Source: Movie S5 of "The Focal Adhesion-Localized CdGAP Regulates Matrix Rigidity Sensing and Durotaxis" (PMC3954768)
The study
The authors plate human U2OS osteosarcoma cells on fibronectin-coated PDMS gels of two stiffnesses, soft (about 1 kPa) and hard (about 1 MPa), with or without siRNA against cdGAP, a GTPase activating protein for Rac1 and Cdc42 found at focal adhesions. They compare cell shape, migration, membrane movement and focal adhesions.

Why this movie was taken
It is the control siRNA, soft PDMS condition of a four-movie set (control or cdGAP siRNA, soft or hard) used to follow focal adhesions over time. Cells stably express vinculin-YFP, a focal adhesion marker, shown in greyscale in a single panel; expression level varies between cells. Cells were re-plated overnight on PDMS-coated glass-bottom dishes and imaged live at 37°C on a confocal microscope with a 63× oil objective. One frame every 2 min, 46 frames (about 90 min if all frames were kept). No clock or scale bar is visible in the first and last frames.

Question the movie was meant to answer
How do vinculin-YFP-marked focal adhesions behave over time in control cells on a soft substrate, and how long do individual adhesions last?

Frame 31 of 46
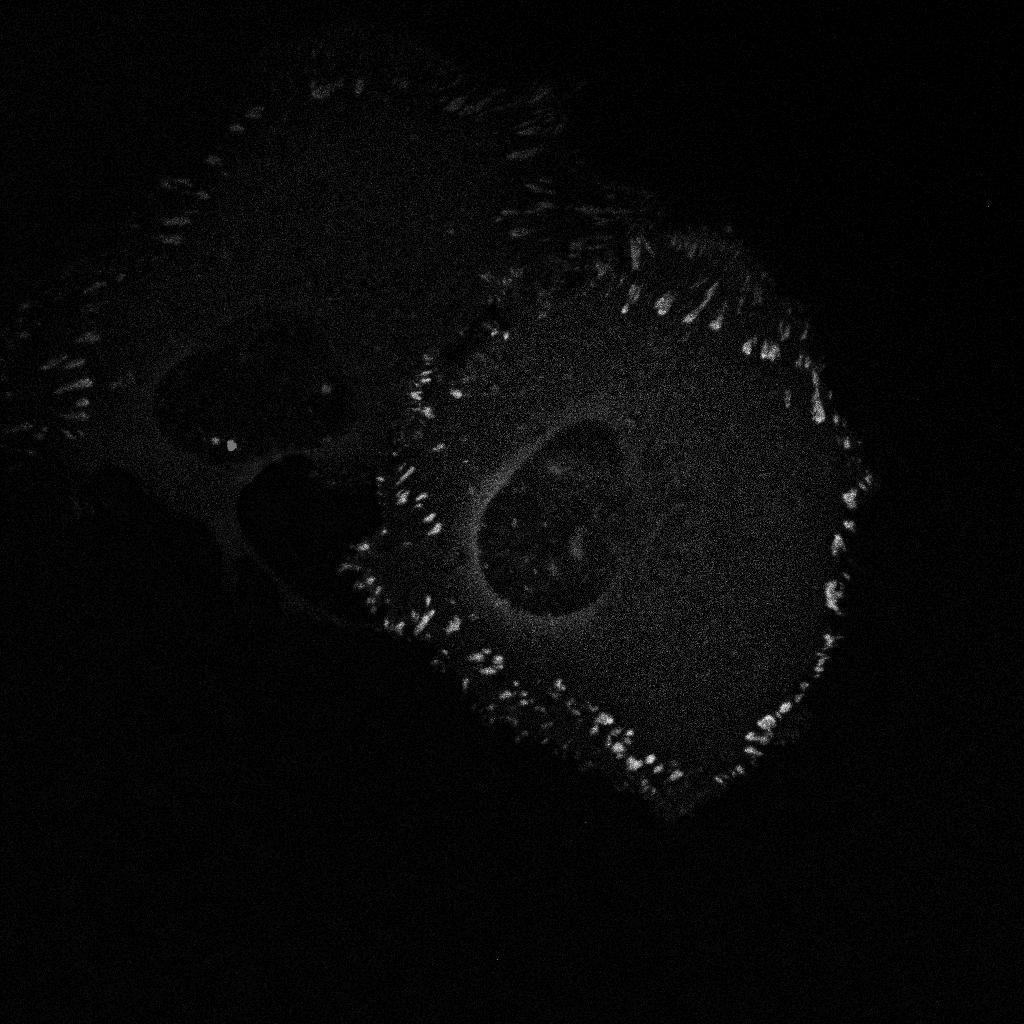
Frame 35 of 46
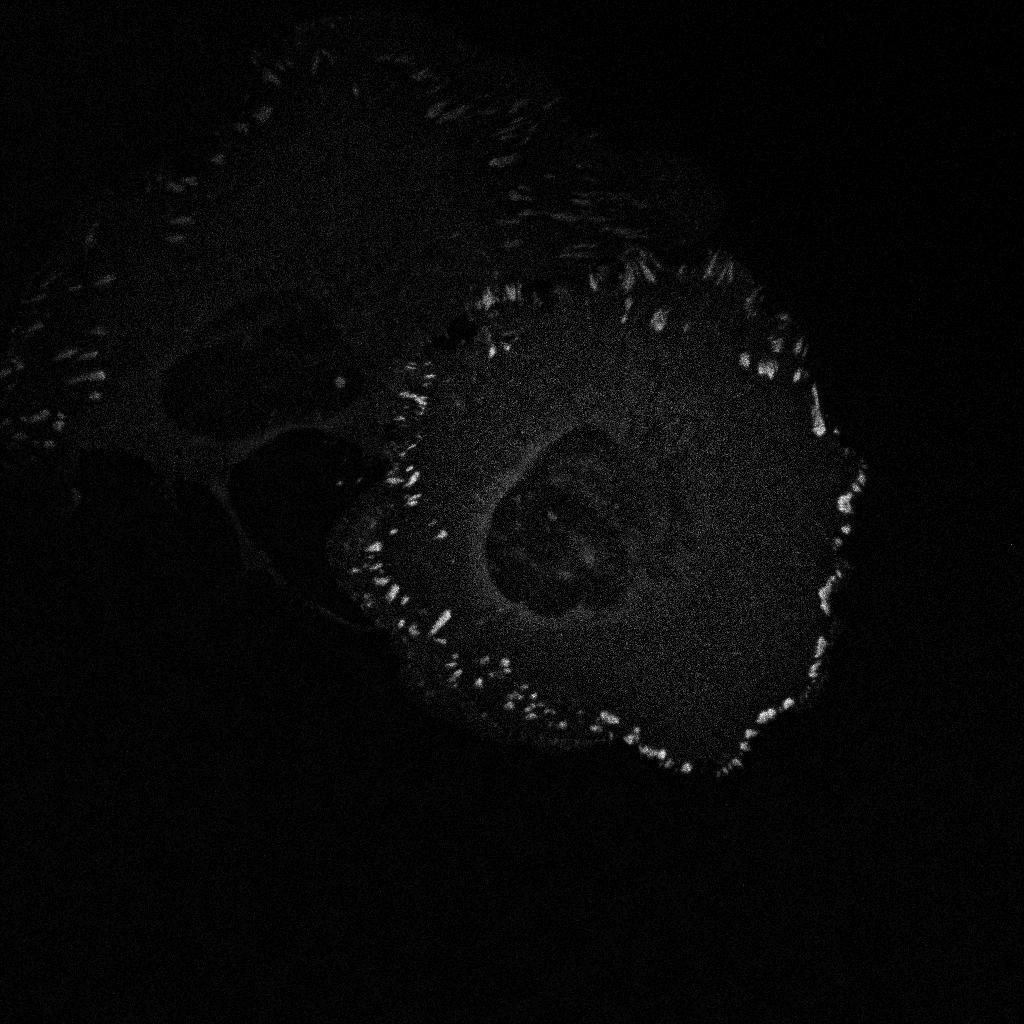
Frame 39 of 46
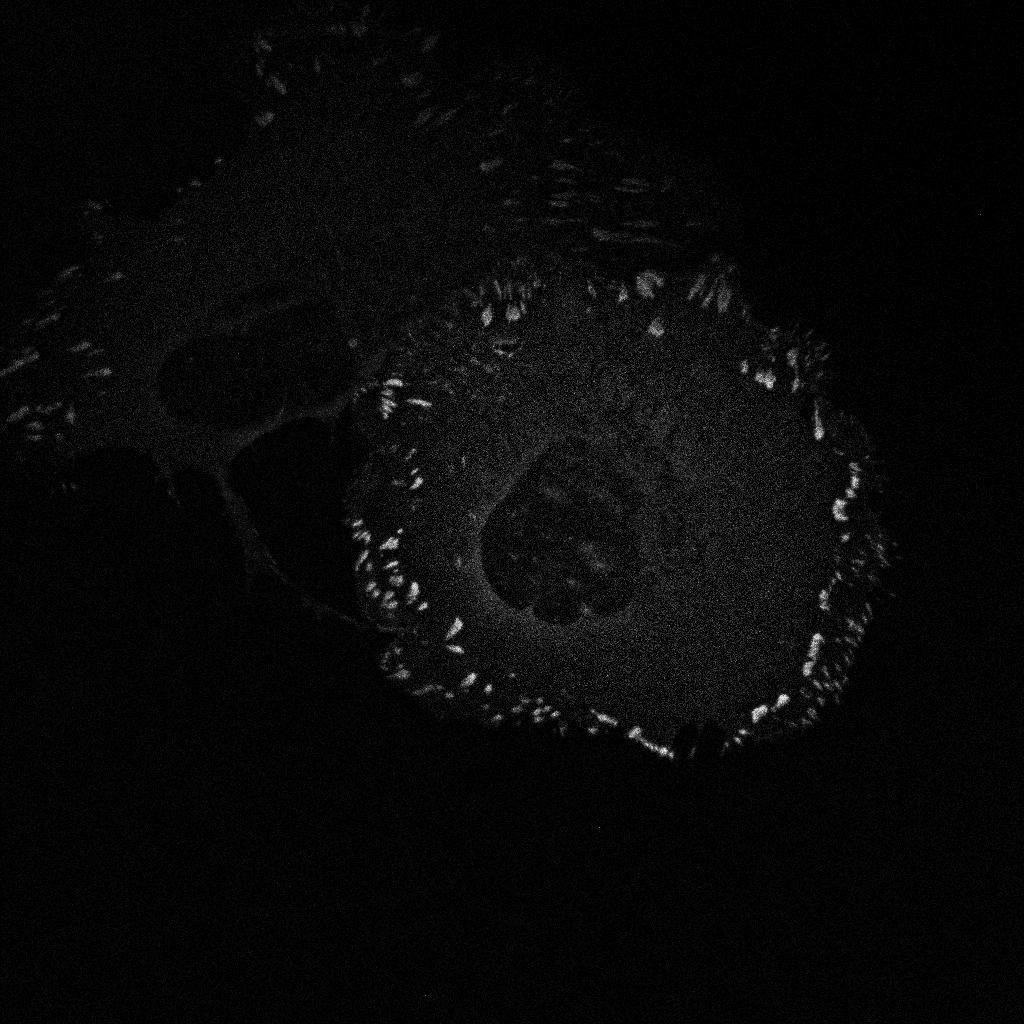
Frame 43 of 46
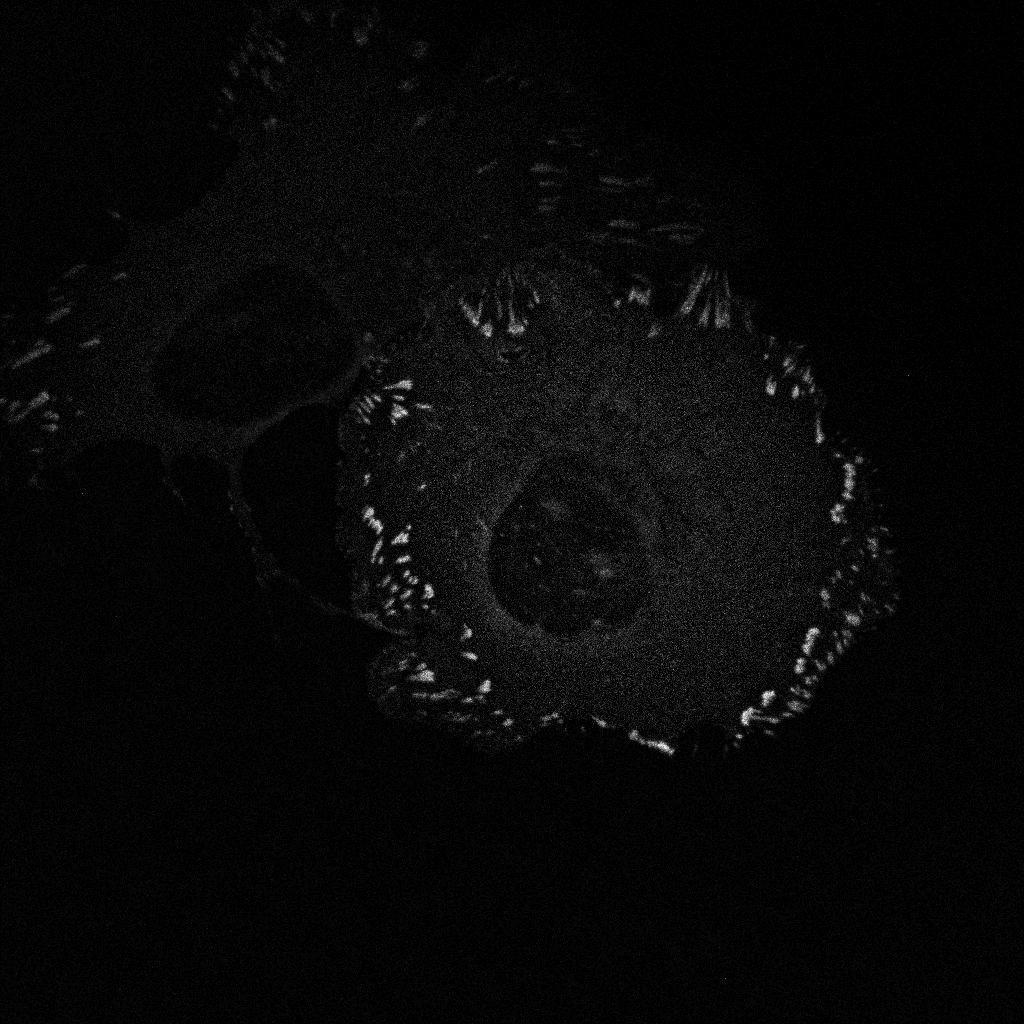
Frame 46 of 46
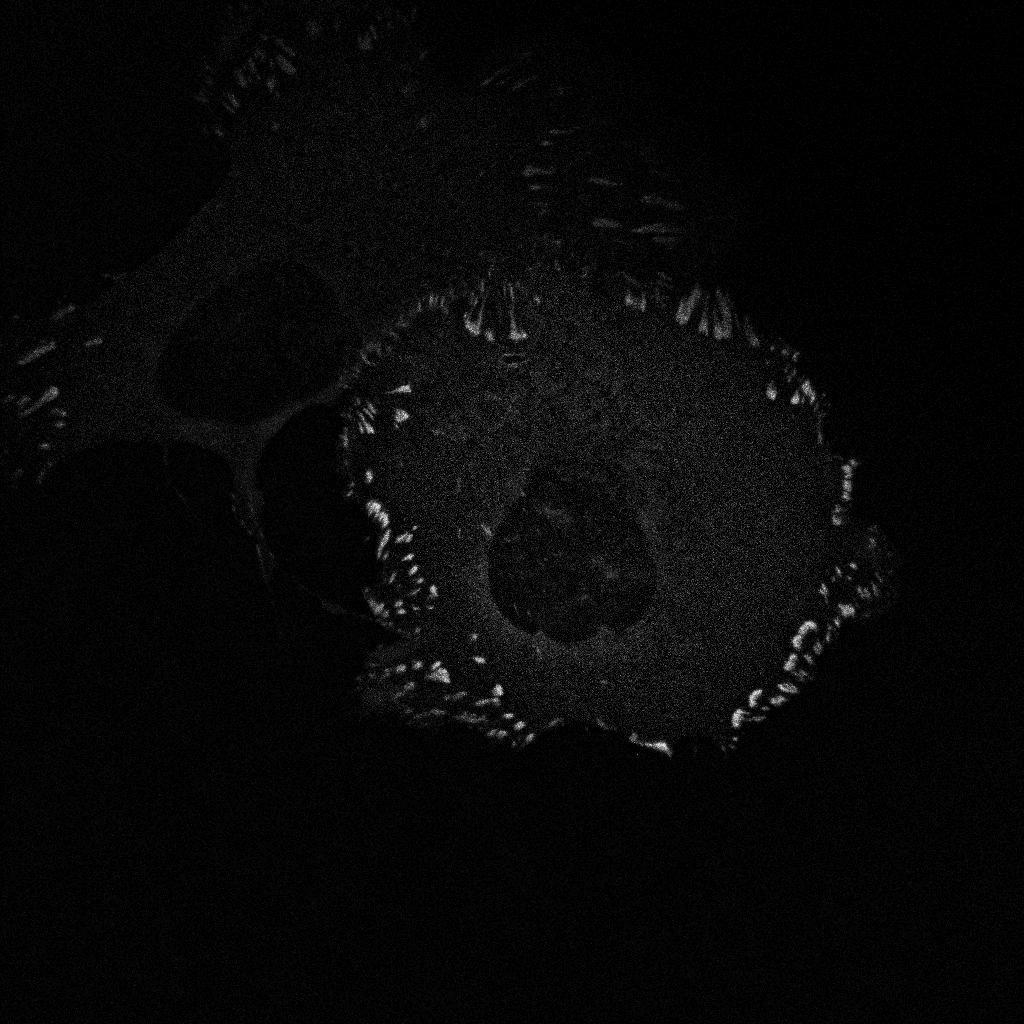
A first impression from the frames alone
A hollow, lens-shaped vinculin structure appears behind a maturing fan and moves inward with it. Frames: two short curved lines meet to enclose a dark slit, lying across the direction of the fan streaks. It is clear at frame 39, still present at frame 46, and creeps inward slowly. It appears near where a small doublet adhesion stood in frames 34-38, and shortly after the nearby cell-cell gap closed. Known: adhesions are usually solid streaks. Inference: candidates are vinculin around a slit-like hole or a trapped bit of the intercellular gap, a folded membrane, a podosome-like rosette seen as a lens, or an adhesion that split across its pulling axis. Its lifetime exceeds 14 min and its identity is unknown.

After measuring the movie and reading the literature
One dark slit in a cell gains vinculin rim
In one cell, a dark slit next to an old edge adhesion became fully outlined by the anchoring protein vinculin when that adhesion was lost, and stayed visible for at least 14 minutes; what the slit is physically was not tested.

Decisive tests of what this structure is (depth, membrane, actin, substrate) cannot be run on a single-plane vinculin movie, so only its form and history are established, in one cell.

The lens is real. In 8 of 8 frames from 39 to 46, thin vinculin lines enclose a dark slit in the brighter cell. Averaged along its path, every sector of the rim is brighter than the centre, the weakest 2.6-fold; the seven strongest look-alikes viewed are groups of solid adhesions and reach at most 1.3-fold. Contrast alone would not have proved it: 1 of 7,879 other positions matched it, and single frames are unexceptional. Focus, brightness and repeated frames do not explain it.

What is new at frame 39 is the complete rim. A pair of adhesions earlier sat at the cell edge beside the gap to the neighbour, and the lamella later protruded beyond them. A dark slit lies just outside the pair at 33-34 and is darkest relative to cytoplasm at 36-37 (p 0.002, 0.001). Continuity is imperfect: a fixed-offset measurement does not separate slit from surroundings at 35-38, nor at 29-32. Between 38 and 39 the pair was lost and the rim completed. I no longer suggest that vinculin was transferred: local signal was already falling, halved by the net measure over that interval, and fell further by 42. The slit moves inward more slowly than the fan (1.5 against 2.8 px/frame), so "moves inward with it" is only roughly right.

My preferred reading, at about 50%, is a gap or ventral pocket left as the edge advanced; the first reader listed trapped gap among its candidates. The interior is darker than cytoplasm but brighter than an open gap, and equals the neighbour's cytoplasm, so a through-hole, a blind pocket and trapped neighbour material all remain possible. A crease in the soft gel also remains; three nearby adhesions showed no recoil when the pair was lost, which is only mild evidence against it.

No second lens was found in 0 of 3 other movies, incompletely searched. S7 contains one larger bright-bordered hole, but it opened inside the cell and nearly closed, so it shows that cell holes occur here, not that re-protrusion makes them.

Fig. 2, which shows this experiment, and the text read do not report the structure; Figs 1 and S1 do not either. Bordered cell holes are known. What remains is a single unexplained example with a vinculin border.

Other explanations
1. Crease, ridge or tear in the soft PDMS: 18%. For: slit lies across the pulling axis; fan approaches it. Against: no outward recoil of 3 nearby tracked adhesions between frames 38 and 39 (all kept moving inward or nearly so, by 1-6 px), though this does not exclude plastic deformation. Substrate not imaged.
2. Neighbour's protrusion lodged in or under the bright cell: 15%. For: interior ~11 equals neighbour cytoplasm ~11. Against: no connection seen; blur could give the same value.
3. De novo hole or local membrane detachment, unrelated to the old gap: 8%. For: the S7 hole opened inside a cell beside a vinculin line, and continuity before 39 is imperfect. Against: dark slit at 36-37 exceeds the null.
4. Flattened vacuole or macropinosome: 4%. S7 vacuoles round up and move to the nucleus; the lens does neither.
5. Two adhesions or one split adhesion: 3%. All eight rim sectors are closed, unlike adhesion pairs.
6. Podosome-like ring: 1%; solitary, no core seen, F-actin untested.
7. Noise, focus or splice: 1%.

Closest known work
Nearest opened: PMC5490010. Holes through endothelial cells are bordered by an actomyosin cable and close by lamellipodia-like waves. Same: a bordered opening within a cell. Differs: toxin-triggered, up to ~10 um radius, actomyosin rim; the passages returned for 'vinculin' and 'focal adhesion' describe no vinculin rim. Left as new: a vinculin outline around a slit beside a former edge adhesion, one example, and only if the slit is an opening.
PMC8185649 (opened): WAVE complex at saddle-curved hole borders, proposed to aid sealing. Same: protein recruitment to a hole border. Differs: WAVE, sealing holes.
Abstract only: PMC3921150, podosome vinculin rings made of straight strands, macrophages; PMC7070051, podosome-like adhesions with membrane invagination on a viscous membrane; PMC4167701, lamellipodial advance/retraction cycles mature adhesions, including on soft gels, no enclosed gap.

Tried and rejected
Vinculin transfer from doublet to rim: signal fell before and after the switch. S7 hole as a re-protrusion example: it opened de novo. A continuous slit from frame 27: not separable from outside at 29-32. Contrast alone as proof: 1 of 7,879 positions matched it. Dark-bar detector: no output, then over 12,000 mostly ordinary hits. Ring detector found the lens (0.48) but ranked adhesion clusters higher. Main frame 29 rosette: separate solid adhesions. Lower-edge scallops, frames 36-46: open to outside, not lenses. Focus jump. Literature searches gave no direct match.

